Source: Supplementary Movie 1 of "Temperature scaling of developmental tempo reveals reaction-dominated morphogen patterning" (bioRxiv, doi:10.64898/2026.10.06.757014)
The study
The authors raise embryos of this fish, whose body temperature follows its surroundings, at a range of temperatures. They measure development, germ-layer patterning, and the production, clearance and diffusion of the signalling proteins Nodal and Lefty, and compare the data with simulations.

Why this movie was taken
It is part of the basic description of whole-embryo development at different temperatures. It is brightfield only, with no fluorescent marker, and no drug treatment is mentioned. Six panels, each with five or six embryos, are labelled by temperature: top row 18, 21 and 26°C; bottom row 28, 30 and 36°C. Recording starts at the one-cell stage (Iwamatsu stage 1). The legend says one image every 2 min over 24 h, but the file has only about 360 distinct frames, so the step here may be nearer 4 min. The clock (bottom left, read as hours:minutes since imaging began) runs from 00:00 to 23:54. The legend gives the scale bar as 500 µm; this looks small for medaka eggs, so treat sizes with caution.

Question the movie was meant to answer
What does development over the first day look like at each temperature, and does it differ between them?

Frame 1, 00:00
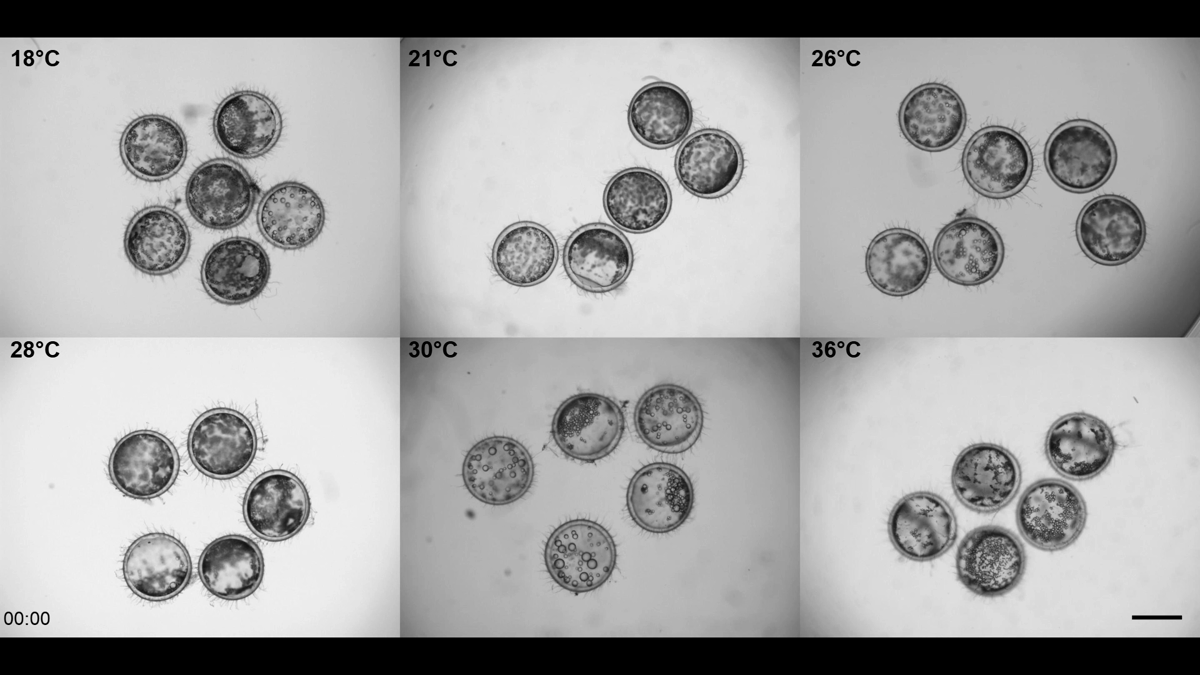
Each medaka egg is one giant cell: a thin cytoplasmic layer surrounds a large, clear yolk carrying lipid droplets, all enclosed in a tough chorion whose hair-like villi fringe every egg here. In medaka, fertilisation sends cytoplasm streaming to the animal pole, where it forms the blastodisc, while oil droplets drift toward the vegetal pole and fuse. Only the disc then cleaves, running largely on maternal stores before the zygotic genome takes over; its cells later spread over the yolk as Nodal and Lefty help pattern the germ layers. Because the embryo cannot set its own temperature, every enzymatic and cytoskeletal step should change rate with the water, and the experiment asks whether development stays ordered from 18 to 36°C.

The eggs are at the stated one-cell stage, and I see no cleavage furrows, though few discs are in profile. A pale cap beneath the chorion of one 21°C egg is probably its blastodisc. Oil remains in many separate droplets, scattered in some eggs and gathered to one side in others, so its segregation is incomplete. The fewer, larger droplets in several 30°C eggs probably reflect clutch, egg orientation or minutes since fertilisation; this frame alone cannot assign them to temperature.

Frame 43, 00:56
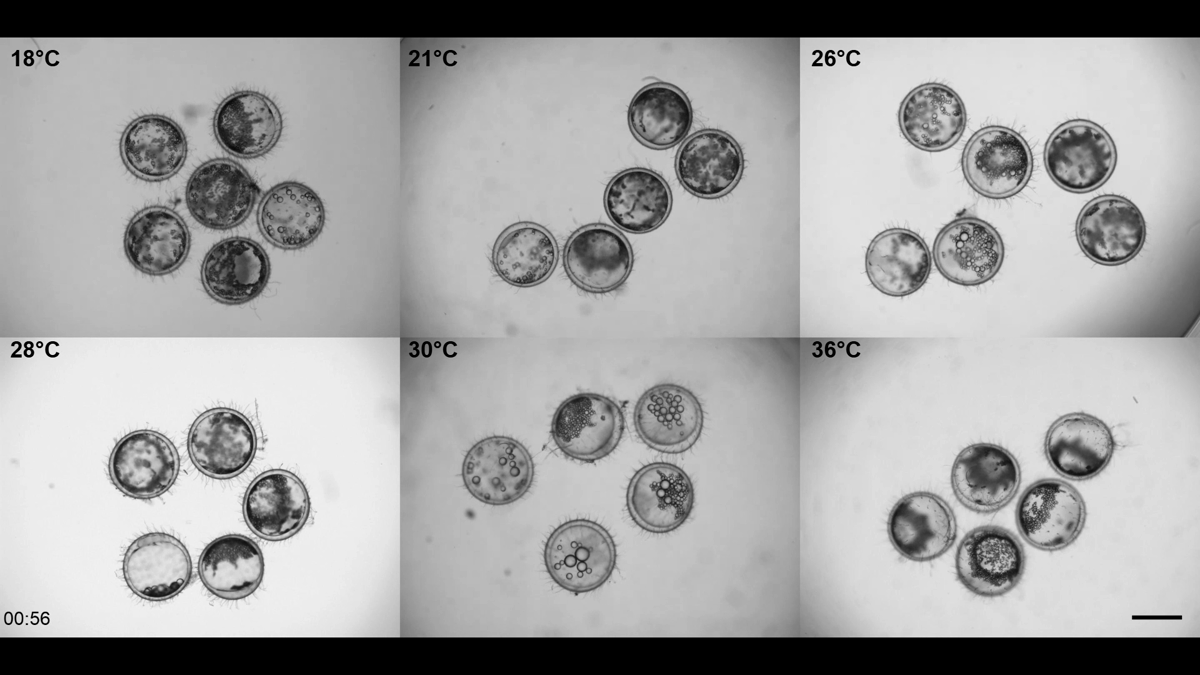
The zygotes are carrying out ooplasmic segregation, and the warm ones are further along. At 36°C, oil clears from large parts of several eggs and collects in one region, with much of the shift done by 00:36. At 30°C, scattered droplets draw into compact groups, and one 28°C egg gathers its oil into a crescent at its edge. Opposite that crescent a pale cap of cytoplasm stands up, and similar caps show in two 36°C eggs and one 21°C egg: these are blastodiscs. Eggs at 18°C regroup only modestly; those at 21 and 26°C are mostly intermediate.

In other medaka eggs, tubulin-rich comets form under the moving oil droplets, but the driving force is still unclear (PMC10834446). Faster motors and cytoskeletal turnover probably contribute to the warm lead, although starting differences blur the ranking. Buoyancy alone would not easily explain gathering at the sides.

I see no certain cleavage furrow, though first cleavage is expected at about an hour near 26°C. One upper-middle 36°C disc already has a lobed edge by about 00:58, possibly its first blastomeres. The 21°C egg with the pale cap rolls abruptly at about 00:47; its cap had lain opposite the oil, so it is probably the blastodisc.

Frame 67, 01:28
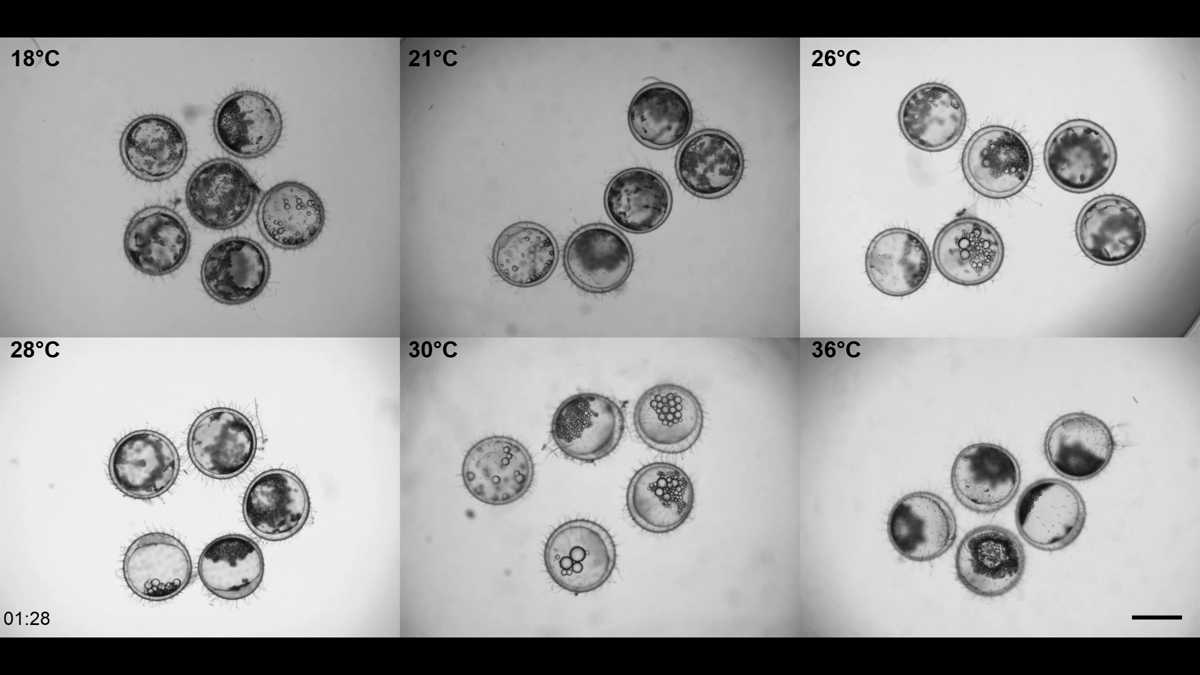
The eggs continue to polarise, and oil droplets now visibly merge as well as migrate. The 36°C eggs remain furthest along: one sweeps its remaining oil into a thin crescent by about 01:16, leaving most of the yolk clear, and the others hold compact masses. At 30°C, the lowest egg loses many of its small satellites and keeps about four large drops. The 28°C crescent becomes a cluster of larger drops, with its blastodisc still opposite, as expected if cytoplasm and oil move to opposite ends.

At 26°C, several eggs draw oil to one side. Most 18 and 21°C eggs still have scattered patches, although one 21°C egg's marginal blastodisc becomes clearer.

The warm discs are beginning to cleave. By about 01:22 the leftmost 30°C disc has a scalloped outline of rounded lobes, fine lines subdivide the upper-middle 36°C disc, and curved edges appear at the margin of one 26°C disc. Blastomeres cannot yet be counted.

Gathering probably promotes oil fusion by pressing droplets together. Drop size is not a clean clock, however: the compact 36°C masses look finer-grained than the 30°C drops, so starting differences matter.

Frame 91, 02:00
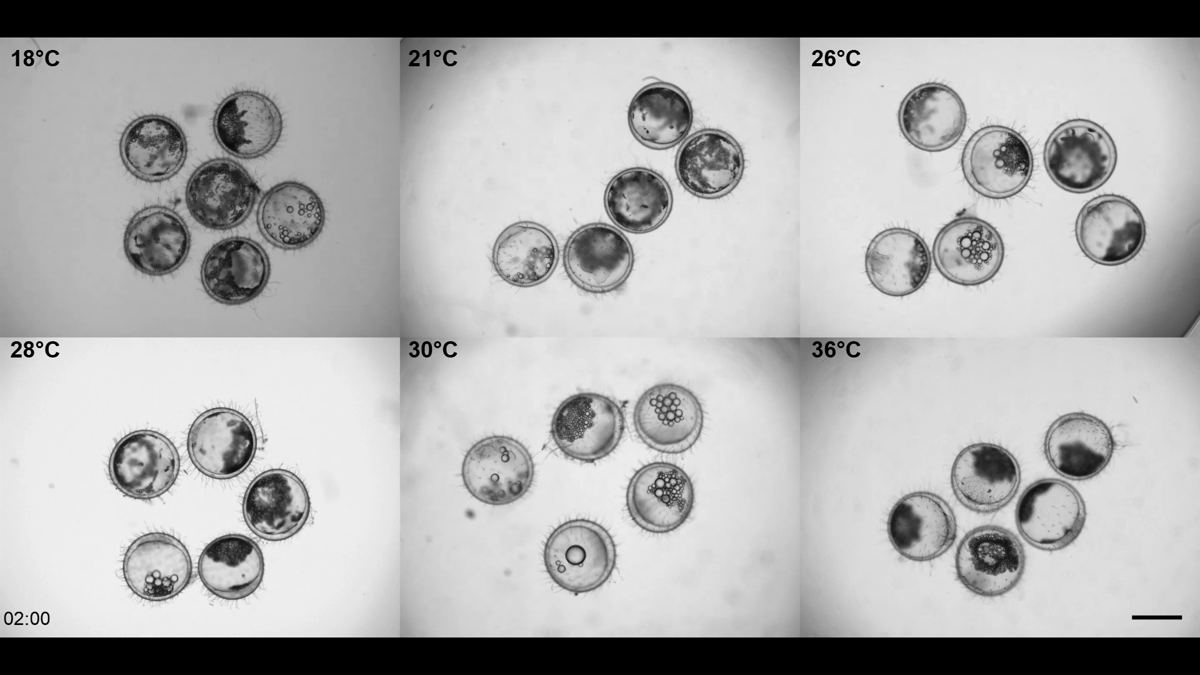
The slower eggs are now catching up in polarisation, while the 36°C eggs have nearly plateaued with their oil already packed. One 26°C egg collects its patches into a mass on one side, mostly by about 01:48, and a 28°C egg clears half its yolk. At 18°C, one egg draws its oil into a compact marginal band, so cold delays this transport without blocking it, though its neighbours remain patchy. The 21°C egg with the marginal cap shows the axis forming well: its droplets leave the blastodisc side and gather roughly opposite.

Cleavage now ranks the embryos. In the upper-middle 36°C disc the cell mesh becomes a fine stipple by 01:43–01:56, as successive divisions halve the cells without growth. The leftmost 30°C disc is crossed by a few radial furrows at 01:32–01:48, and one 26°C disc shows several curved cell outlines by 01:48. The 18°C discs still look undivided.

At 30°C, the lowest egg fuses its few large drops into two by about 01:38, then into one dominant drop by 02:00, with small satellites remaining. The 36°C masses stay fine-grained, so gathering and fusion are separable; droplet surface properties or clutch probably contribute.

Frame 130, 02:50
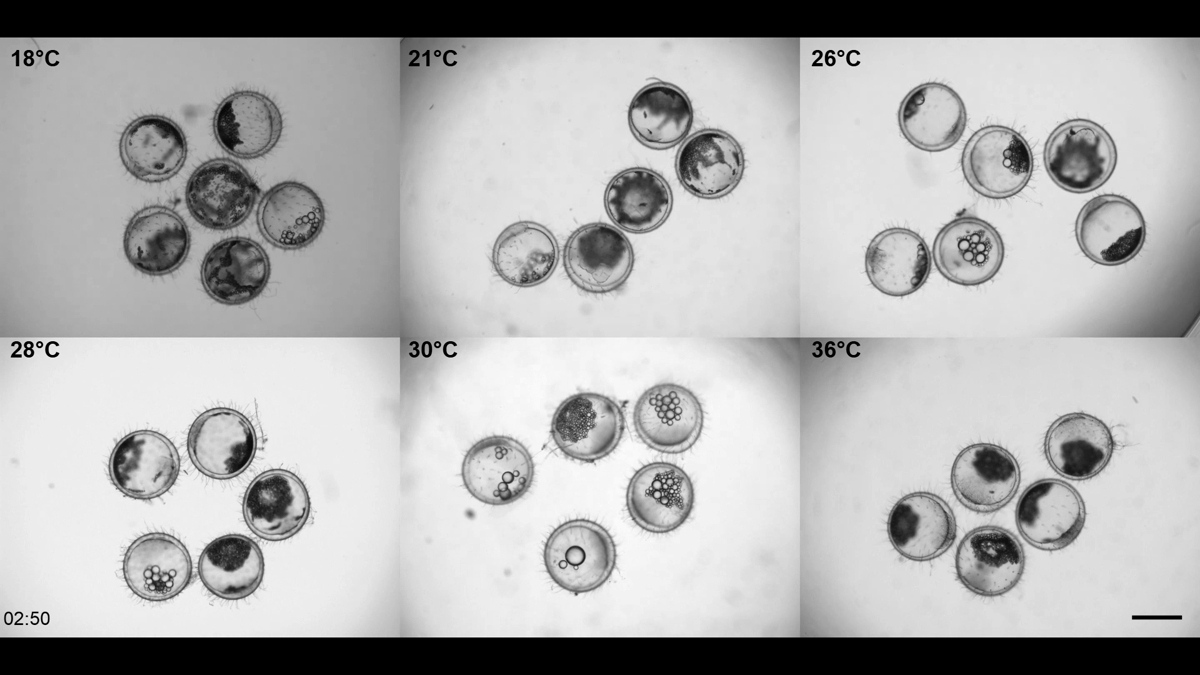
Oil segregation is now finishing at intermediate temperatures, while the coldest eggs are still partway through. At 26°C, three eggs pack their oil against one margin: one tightens a broad mass into a crescent by about 02:18, and another clears nearly all its yolk by about 02:34. Two 28°C eggs consolidate similarly. At 18°C, one egg's loose droplets approach the margin and become fewer and larger, and another clears its centre, but two neighbours remain broadly patchy. Oil in the 21°C eggs retracts more slowly.

At 30°C, the leftmost egg draws separate drops into a touching cluster, mainly by 02:26, leaving one small trio far away. The lowest egg's paired satellites become one, probably by fusion, while neighbouring clusters barely change, so contact alone does not ensure rapid fusion. At 36°C, even the crescent egg thickens its oil into a patch.

Division is visible in step with warmth. At 26°C, one disc at the margin shows a network of cells at 02:04–02:28, and a second, emerging from behind its oil, has internal boundaries by 02:47, in keeping with the 8–16 cells usual at this time. The 36°C stipple becomes too fine to resolve. One 21°C disc gains its first few lines by about 02:39, and one 18°C disc only faint ones by 02:52.

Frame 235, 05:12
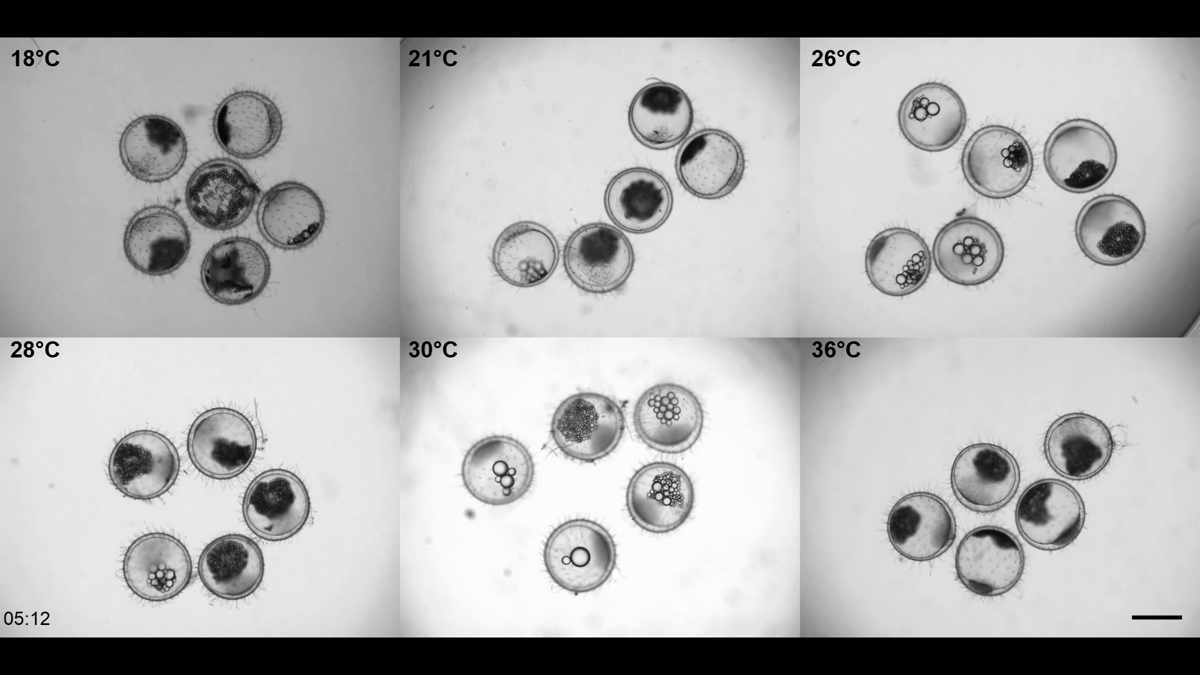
The colder embryos are completing oil segregation while cleavage continues everywhere, more slowly in the cold. In the 26°C egg whose oil is lobed, the disc divides into dozens of outlined cells by about 03:35 and a fine mesh by 04:00; by 04:33 it stands as a dark, thick mound whose cells no longer show separately. One 21°C disc reaches polygonal cells at about 04:00. One 18°C disc has only a few lines at 03:16 and a coarse network of many cells by 04:52. Similar fineness was reached at 36°C by about 01:50, so the same division sequence runs at very different rates. Fineness is not a cell count, because discs differ in tilt.

At 18°C, two eggs gather diffuse oil into compact masses, but the central egg remains patchy, supporting delay rather than arrest. At 21°C, one egg clears its scattered patches to a margin and another retracts its scalloped oil edge into a dense mass. The lobed 26°C egg draws its oil to one side by 04:26.

At 30°C, the stray trio joins the leftmost egg's cluster by about 03:43, and much of that cluster then fuses, while two neighbouring clusters stay almost unfused, strengthening the separation of gathering from fusion. At 26°C and above, shaded caps thicken opposite the oil, as the disc becomes a mound of cells.

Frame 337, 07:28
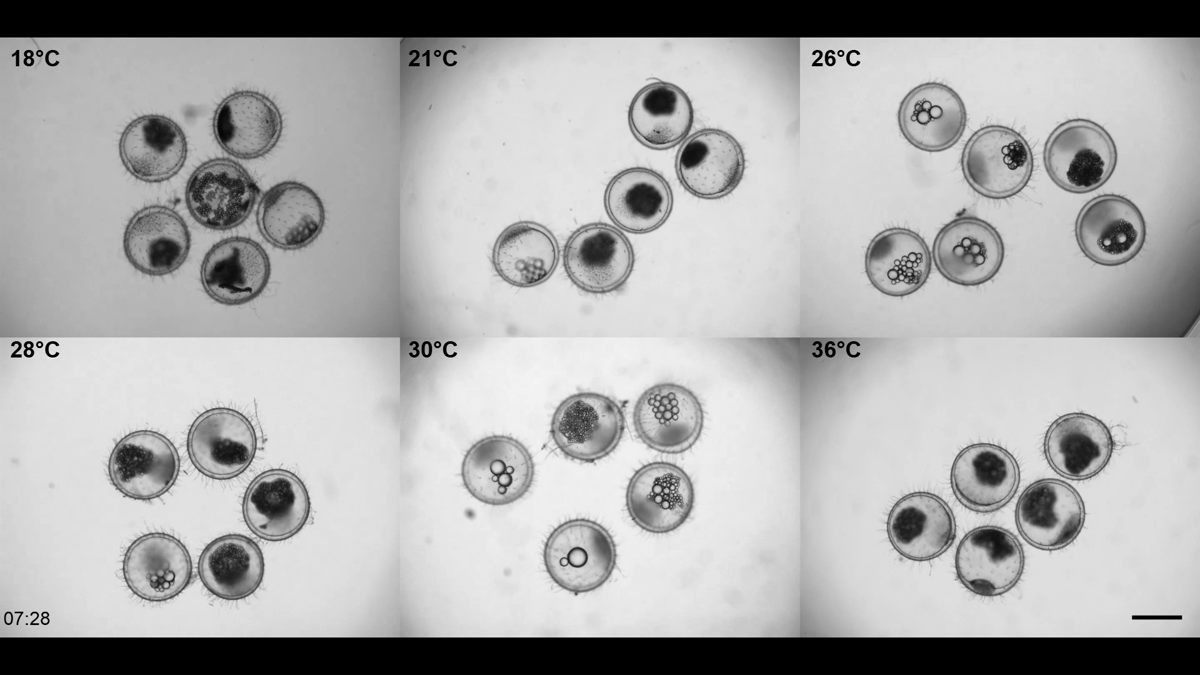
The embryos are passing from cleavage into blastula stages, and the cold ones lag visibly. Individual cells are still outlined in the 18 and 21°C discs and keep getting smaller, whereas caps at 26°C and above are smooth, dark mounds whose cells are too small to see. At 30°C these mounds are densest at about 06:00–06:40. The leftmost 36°C cap is already past its densest, paling and widening after about 06:10, probably the first blastoderm to flatten, although a small roll could contribute. A lower-edge 36°C cap stays small and compact.

Cold eggs finish packing their oil. At 18°C, the lowest egg draws its sprawling patches into one mass with a trailing arm, and its lower-left neighbour tightens its mass. The central egg stays patchy, so it lags even its siblings.

In one 26°C egg, two large clear drops emerge within a fine-grained mass by about 05:56, probably by fusion. Fine-grained oil can therefore fuse after a long delay, whereas the 30°C clusters barely change.

Oil shifts inward from the margin in single eggs at 21, 26 and 36°C, probably the buoyant vegetal side rolling uppermost. At 26°C, medaka are normally at blastula stages now, around the onset of zygotic transcription, which brightfield cannot report.

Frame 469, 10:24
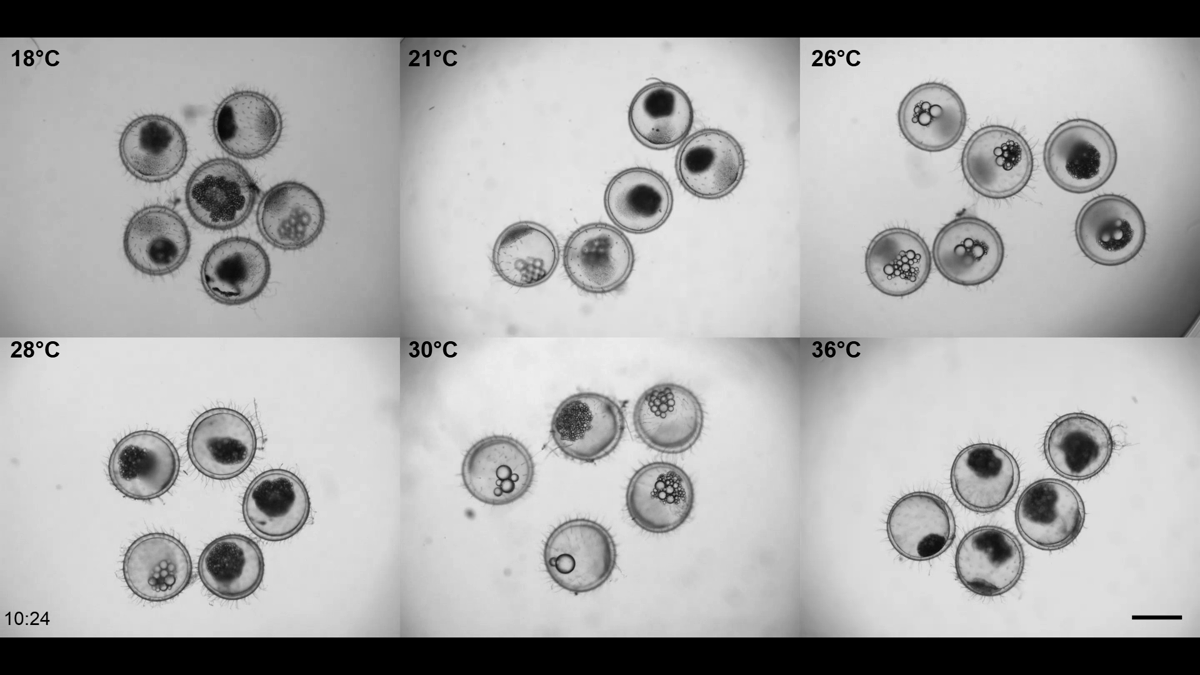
Blastoderms in the warm embryos are now spreading, probably the start of epiboly. At 30°C the dense caps pale and broaden from about 07:30, plainly by 08:56, as expected when a mound of blastomeres flattens over the yolk. At 28°C caps begin to pale later, by about 09:30, while several 26°C caps stay dense, so the order follows temperature.

At 36°C the response splits. The leftmost egg's cap has thinned to a rim by about 08:30, as early as any, and the right-hand egg's dark cap pales unevenly and becomes ragged. The lowest egg keeps a small compact cap, and the upper-right egg hardly changes, which suggests these two are failing to spread.

The leftmost 36°C embryo then turns inside its chorion: from about 09:15 its oil slides along the margin and passes more than half-way round by 10:08. Its mass stays whole, so the yolk is rotating rather than rupturing. At 30°C the upper-middle egg starts to turn from about 09:30, and others follow around 10:00, including the lowest, whose oil shifts to the opposite margin.

The central 18°C egg finally contracts its scattered oil into one mass. One 21°C mass resolves into larger drops, mainly from 08:56, consistent with late fusion.

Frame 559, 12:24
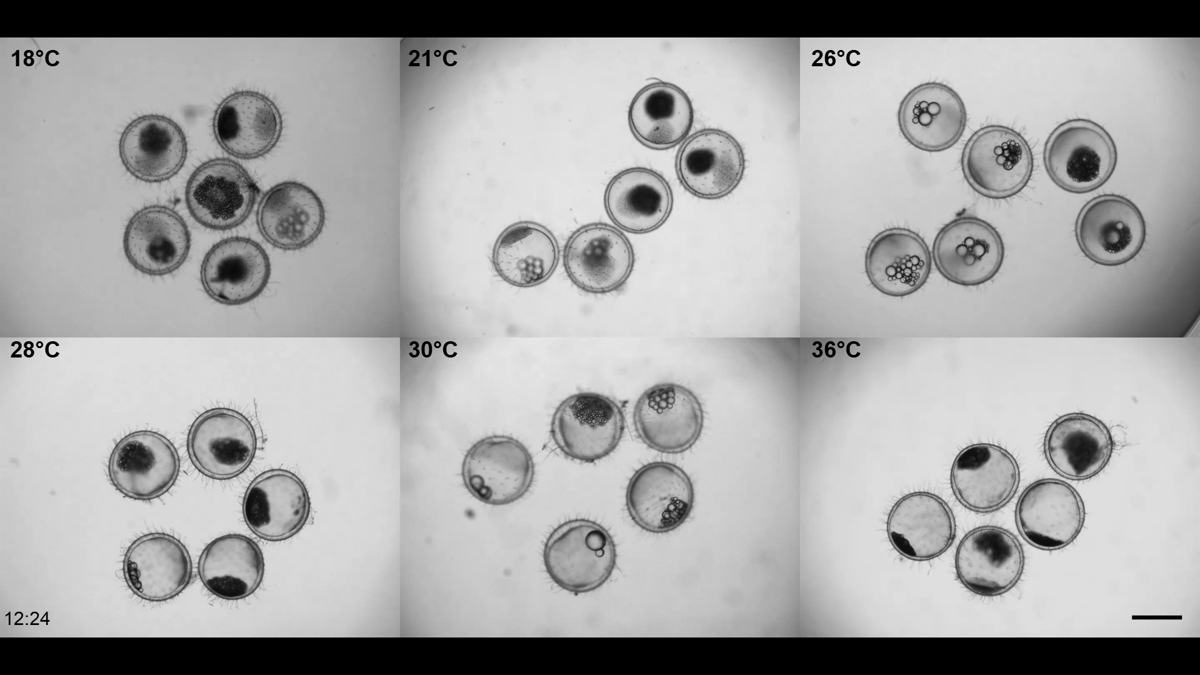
Turning inside the chorion has spread through the warm embryos. At 30°C, intact oil clusters change position repeatedly: the upper-middle egg's cluster moves low, returns centrally and ends near the top. At 28°C, three eggs join at about 11:06–11:22, while their siblings only begin near the end. Whole clusters travelling together indicate egg rotation rather than oil transport. In medaka, rhythmic contraction waves in the blastoderm's surface layers begin around gastrulation and can turn the egg; they probably contribute here, along with shifting weight as the blastoderm spreads, although I cannot resolve the waves.

At 36°C, the right-hand egg joins from about 10:35, and its oil travels from the upper side to the lower margin by 12:07 as the ragged remains of its cap thin away over the yolk. With the leftmost and upper-middle eggs also moving, three of five blastoderms have spread enough to turn. The other two stay put: the lowest keeps a dark cap with a ragged inner edge, and the upper-right collects dark lumps, probably a blastoderm that is not spreading normally.

At 26°C, several caps broaden and pale into marginal crescents without obvious rolling, probably starting epiboly later than at 30°C. Most visible 18 and 21°C caps remain compact, while the lowest 18°C egg retracts most of its oil arm.

